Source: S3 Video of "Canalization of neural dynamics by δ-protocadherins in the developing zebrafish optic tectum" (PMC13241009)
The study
The authors show drifting gratings to live zebrafish larvae, record neural activity in the optic tectum by two-photon calcium imaging, and compare wild type with mutants lacking the cell adhesion molecules Pcdh19 or Pcdh17.

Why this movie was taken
It is the example recording for the homozygous pcdh19-10bp mutant (indel in exon 1, no functional Pcdh19). The larva is 6 days old, unanaesthetised, embedded in agarose, and carries elavl3:H2B-GCaMP8s, a pan-neuronal calcium sensor in nuclei (grey, brighter when calcium rises). Single panel: one plane of a 7-plane stack (10 µm spacing), one stack per second for 735 s, motion corrected, brightness and contrast adjusted. Gratings in 12 directions, 5 s on and 10 s grey, were shown to the right eye; the set was given three times, 50 s apart. The left half of the tectum was analysed; in the wild type video it is the lower half, and the same orientation is likely here but not stated. No clock, stimulus marker or scale bar is visible in the supplied frames. Original pixels were 0.65 µm (512 x 512); the scale of this 256 x 256 file is not stated.

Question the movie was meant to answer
What does neural activity in the tectum look like during repeated visual stimulation in a larva without Pcdh19?

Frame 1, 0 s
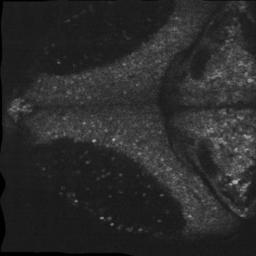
This is the visual midbrain of a live larva, with the brain's front end apparently at the pointed end of the tectum. Periventricular neurons pack both tectal lobes along the midline, and they send dendrites into the neuropil on each flank, where retinal axons contact them. The sensor is confined to nuclei, so the neuropil looks dark although it is full of synapses. The few nuclei scattered inside it and along its outer rim are probably interneurons, including superficial ones. The brighter tissue behind the tectum is probably cerebellum and adjoining hindbrain.

In zebrafish, retinal axons cross completely, so gratings shown to the right eye should drive the left tectum, probably the lower lobe here. Direction-selective input and local inhibition normally shape which neurons fire. Earlier work found Pcdh19 in radial columns of tectal neurons that lose their order without it. The recording asks how activity looks in such a circuit.

At this moment both lobes retain a recognisable cell layer and neuropil. Most tectal nuclei are dim, with a few bright ones at the neuropil border and outer rim, consistent with sparse activity. One frame cannot separate raised calcium from strong sensor expression, nor can it link these cells to a stimulus.

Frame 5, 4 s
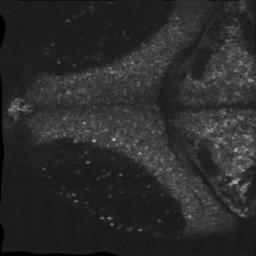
The tectum shows no clear population response over these four seconds. The periventricular neurons stay mostly dim in both lobes, and no group of them brightens together in the lobe that probably receives the right eye's input. This could be a baseline period, but without a stimulus marker that is a guess.

The two bright nuclei at the neuropil border and the brightest ones along the outer rim hold nearly steady. Nuclear calcium signals typically fade over seconds, so these cells could be tonically active or simply carry more sensor; four seconds is too short to decide. One nucleus deep in the probable left neuropil fades steadily, as a calcium signal might after a burst of firing. However, faint nuclei also appear in the opposite neuropil as the midline cleft behind the tectum changes outline, so a slight shift in depth of this awake larva could explain the fading too.

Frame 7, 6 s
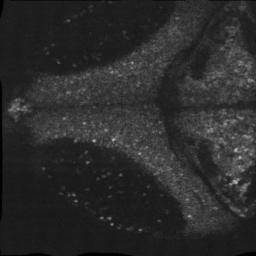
The tectum still shows no coordinated response: periventricular neurons in both lobes keep roughly the same dim, scattered pattern. One neuron just inside the neuropil border of the probable left lobe, near the two steadily bright ones, has brightened modestly without moving. This could be a small calcium rise after a brief burst, since nuclear signal lags firing, but a single rise close to the flicker level cannot be tied to a grating or to the loss of Pcdh19.

The two bright border neurons and the outer-rim cells have stayed bright for six seconds, which leans towards strong sensor expression or sustained high calcium rather than a single brief burst. Some faint nuclei in the opposite neuropil have dimmed again as the cleft behind the tectum changes outline, which supports the earlier suspicion of small depth shifts in this awake larva. Changes in single faint nuclei are therefore weak evidence of firing.

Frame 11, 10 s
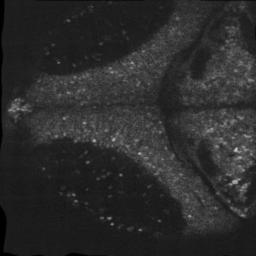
The tectum still shows no shared calcium response: the periventricular neurons keep their dim, scattered pattern in both lobes, with no cluster or radial column lighting up together. The neuron just inside the left border that had brightened at 6 s is already dimmer at 7 s and stays dim at 10 s. Such a quick drop is fast for a nuclear calcium signal, so noise or movement explains that earlier rise at least as well as a brief burst.

The tissue itself probably shifted slightly. The cleft behind the tectum changes outline, some bright hindbrain nuclei on the opposite side fade, and one nucleus in the opposite neuropil brightens. That nucleus could have fired, but the depth shift is a simpler account. The two border neurons stay bright, again favouring strong sensor expression or sustained calcium. Nothing here can yet be assigned to a grating or to the loss of Pcdh19.

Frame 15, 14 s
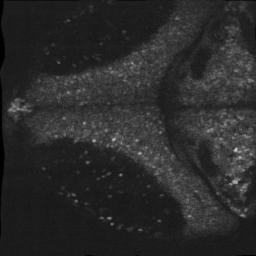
The left tectum still gives no population response at 14 s. The mean signal of its middle and rear cell layer is no higher at 14 s than at 10 s, and the few nuclei that look brighter beside and behind the two steadily bright border cells are within the flicker seen from one moment to the next. One border neuron behind them does climb steadily through these 14 s, so single cells may be raising their calcium on their own.

Since the start, the front and middle of the cell layer have brightened slightly in both lobes. Right-eye input should reach the left lobe alone, so a shared gain of this kind points to the tissue settling in depth or to a general change of state, not to a visual response. The interneurons scattered in the left neuropil and along its outer rim hold nearly steady. Sparse, uncoordinated activity is what a tectum without a moving stimulus should show, and nothing here separates this mutant from a normal larva.

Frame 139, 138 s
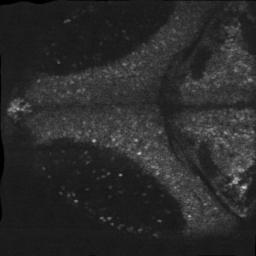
The left tectum has become strongly and repeatedly active. Its rear cell layer steps up between 14 and 16 s and stays raised for about 20 s. Surges starting near 36 and 51 s then recruit a compact block of neurons spanning the full depth of the rear layer. From 66 s a regular series begins, at about 66, 81, 96, 111 and 126 s. The first is the largest and spreads into the middle of the layer. The 15 s spacing matches 5 s of motion and 10 s of grey, and the wild type recording's first strong response also falls at 66 s, so gratings probably start there. The earlier activity is absent in that recording; its cause is unknown.

In the fifth response of the series these neurons are fairly dim at 124 s, raised by 126 s, strongest to about 130 s and back at their starting level by 138 s. The responding cells form a scatter across the middle and rear, less compact than the earlier block. The opposite lobe shows no matching rise, which supports crossed retinal drive and calling this lobe the left tectum.

Without Pcdh19, these neurons can evidently still be recruited together. One of the two border neurons is dimmer than at 14 s, so part of its brightness was probably calcium.

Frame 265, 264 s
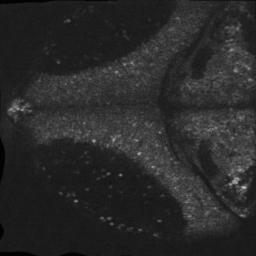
The left tectum is now in a pause. After 138 s it responds seven more times at the same 15 s spacing, starting near 141, 156, 171, 186, 201, 216 and 231 s; the rise at 216 s is the strongest of these. That completes twelve responses since 66 s, one for each grating direction, so the first set probably ended with the grey that follows the last one. The rear cell layer then decays and lies flat from about 252 to 264 s, slightly below its level at 138 s.

Response strength varies from one grating to the next, and so do the cells that brighten most, as expected if tectal neurons prefer particular directions. Between gratings the signal does not always fall fully, because nuclear calcium outlasts the firing.

Some front neurons of the opposite lobe and many hindbrain nuclei are also dimmer than at 138 s, so activity or depth may have changed more widely. Several border, neuropil and outer-rim nuclei stay bright through the pause, which for them favours strong sensor expression or sustained calcium. The mutant tectum returns to a low baseline without stimulation and shows no continuous widespread firing.

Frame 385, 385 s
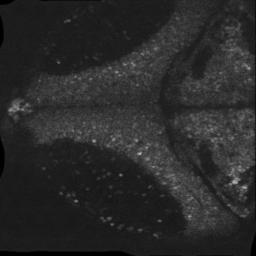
The left tectum is part-way through a second series of grating responses. It left the pause with two strong surges, near 266 and 282 s, in the same compact block of the rear cell layer that fired near 36 and 51 s. Both come 230 s after the earlier pair. Scattered responses every 15 s then resume from about 296 s. As 12 gratings take 180 s and the pause 50 s, 230 s is the period of the whole protocol, so these surges are locked to it and are not spontaneous. What they respond to is unknown; a sharply bounded block in a retinotopic map suggests something in one part of the visual field.

The sixth response of this series rises from 371 s, is strongest around 373 to 377 s and fades to baseline by 385 s. It is concentrated in the rear of the layer, and the opposite lobe changes far less. In zebrafish the rear tectum maps the visual field behind the larva [PMC7550190], so this bias may reflect where the gratings were seen.

The pattern of cells that brighten at a given place in the series resembles that at the same place in the first series far more than that at other places. Without Pcdh19, much the same neurons are therefore recruited when the sequence repeats.

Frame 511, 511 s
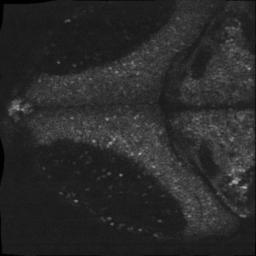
The left tectum has just fired as a block of neurons spanning nearly the full thickness of the rear cell layer, from deep cells beside the cleft to the neuropil border. Before that, the second series finished with six more grating responses, the last starting near 461 s, and the lobe fell to its lowest level so far by 495 s. The block is raised at 497 s, peaks near 499 s, then falls through 501 to 504 s towards the level at 511 s. The deep rear neurons dim first, while a few border nuclei and several scattered near the midline stay bright to 511 s, probably from stronger or longer firing. The rear of the opposite lobe stays flat, which again favours crossed retinal drive over a depth shift.

The burst comes about 230 s after the one near 266 s and 460 s after the one near 36 s, and it recruits a similar pattern of cells each time. It is therefore tied to the protocol although it falls in the pause between grating sets. The pcdh17 mutant recording shows surges at the same times and the wild type recording hardly any, so either the lead-in stimulus differed between sessions or that fish responded less.

Without Pcdh19 the rear tectum still recruits many neurons together and returns to quiet within seconds.

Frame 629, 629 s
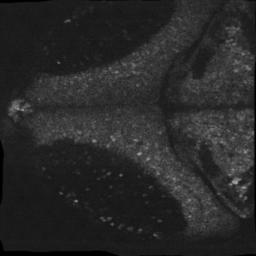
The left tectum is again answering gratings, now more weakly. A second surge near 512 s, the partner of the one at 497 s, fills the same rear block and peaks near 515 s, as strongly as before. Scattered responses then follow every 15 s from about 527 s. In the seventh of these, periventricular neurons are fairly dim at 615 s, brighten from 617 s, are strongest around 619 to 623 s, then fade to baseline by 629 s, leaving a few border nuclei raised. The middle and rear of the cell layer lead again and the opposite lobe changes much less.

Over the first seven gratings of each set, the mean rise in the rear layer has dropped from about 16% in the first set to 11% in the second and 9% in the third. Bleaching alone should spare this relative measure, and the paired surges have not weakened, so some habituation to the gratings is likely. The wild type video shows a similar drop, so this is no sign of failure in the mutant.

Several nuclei near the midline that were bright at 511 s are now dim, so their earlier signal was probably calcium and a partly different group responds to this grating. The order of patterns through the series again matches the earlier sets, as expected of direction-tuned cells.

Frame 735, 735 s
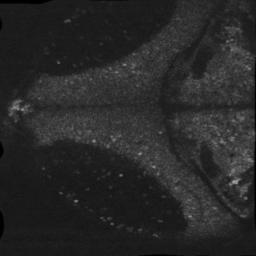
The left tectum ends the recording in a quiet state. It has given five more responses since 629 s, starting near 632, 647, 662, 677 and 692 s, which completes the twelve of the third set. The rear cell layer then decays over about 20 s. From 721 to 735 s its periventricular neurons stay dim and scattered, at the lowest level of the whole recording, with no shared rise. That is what a grey screen after the last grating should leave, so the earlier rhythm belonged to the stimulus.

A deep neuron beside the cleft and one at the neuropil border stand out now because their neighbours have gone dark; neither has gained signal since 629 s. Strong sensor expression is their simplest explanation. Another border neuron that was bright at 629 s has dimmed markedly, so its earlier signal was largely calcium. The hindbrain dims slightly on the left, and slow bleaching or depth drift probably adds to the low final level.

Overall, tectal neurons without Pcdh19 respond on one side, mostly in the middle and rear, to each grating of three repeated sets and return to low activity. Cells that prefer particular places in the sequence keep that preference across sets, so selectivity is not abolished. Whether it is normal needs many wild type and mutant larvae.

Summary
Retinal axons cross to the opposite tectum, contacting periventricular dendrites in the neuropil. Gratings shown to the right eye should therefore drive left periventricular neurons, which report calcium through their nuclei. The lower lobe is almost certainly the left tectum, because its neurons follow the stimulus rhythm and the opposite lobe does not.

For 14 s these neurons were mostly dim. The rear cell layer stepped up by 16 s and surged near 36 and 51 s. From 66 s the left tectum responded every 15 s, twelve times, then fell quiet by 252–264 s. The same sequence of two surges and twelve responses repeated from 266 s and from 497 s, and activity was lowest at 721–735 s. Each rise took a few seconds and the decay was slower, as expected for a brief shared drive followed by lingering nuclear calcium. Responses led in the middle and rear of the cell layer.

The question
Largely answered for this one plane. Without Pcdh19, the tectum is fairly quiet at rest and answers the gratings with one-sided responses at 15 s intervals, in three sets about 230 s apart. That equals twelve gratings of 15 s plus a 50 s pause, and wild type responses fall at the same times, although no marker shows the stimulus.

Much the same cells respond at the same place in each set. About 31% of the resolved left nuclei (28 of 89) kept their preference across all three sets, against under 1% expected by chance and 1% in the opposite lobe. Stimulus selectivity therefore survives. Its strength relative to wild type cannot be judged from one animal each; the same test gave about 13% in the wild type plane, and differences in noise, depth and movement could explain that.

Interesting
1. A sharply bounded block spanning the rear cell layer fires twice before each grating set, near 36 and 51, 266 and 282, and 497 and 512 s. It is locked to the protocol, recurs in the pcdh17 mutant video and is nearly absent in the wild type. A stimulus confined to one part of the visual field is a guess. Check the stimulus log, then show that stimulus to both genotypes.

2. The patterns of responding cells change gradually through a set, and the twelfth resembles the first. This is what direction tuning would give if directions advanced in 30° steps around a circle. The repeat is clear, the order of directions is not stated. Compare tuning curves cell by cell with the log.

3. Responses to gratings weaken across sets, from about 16% to 9% in the rear layer, while the paired surges do not. Habituation is likely, and wild type shows a similar decline. Slow depth drift and bleaching may add to it. Change the order of sets, or rest the larva between them, and compare recovery in both genotypes.

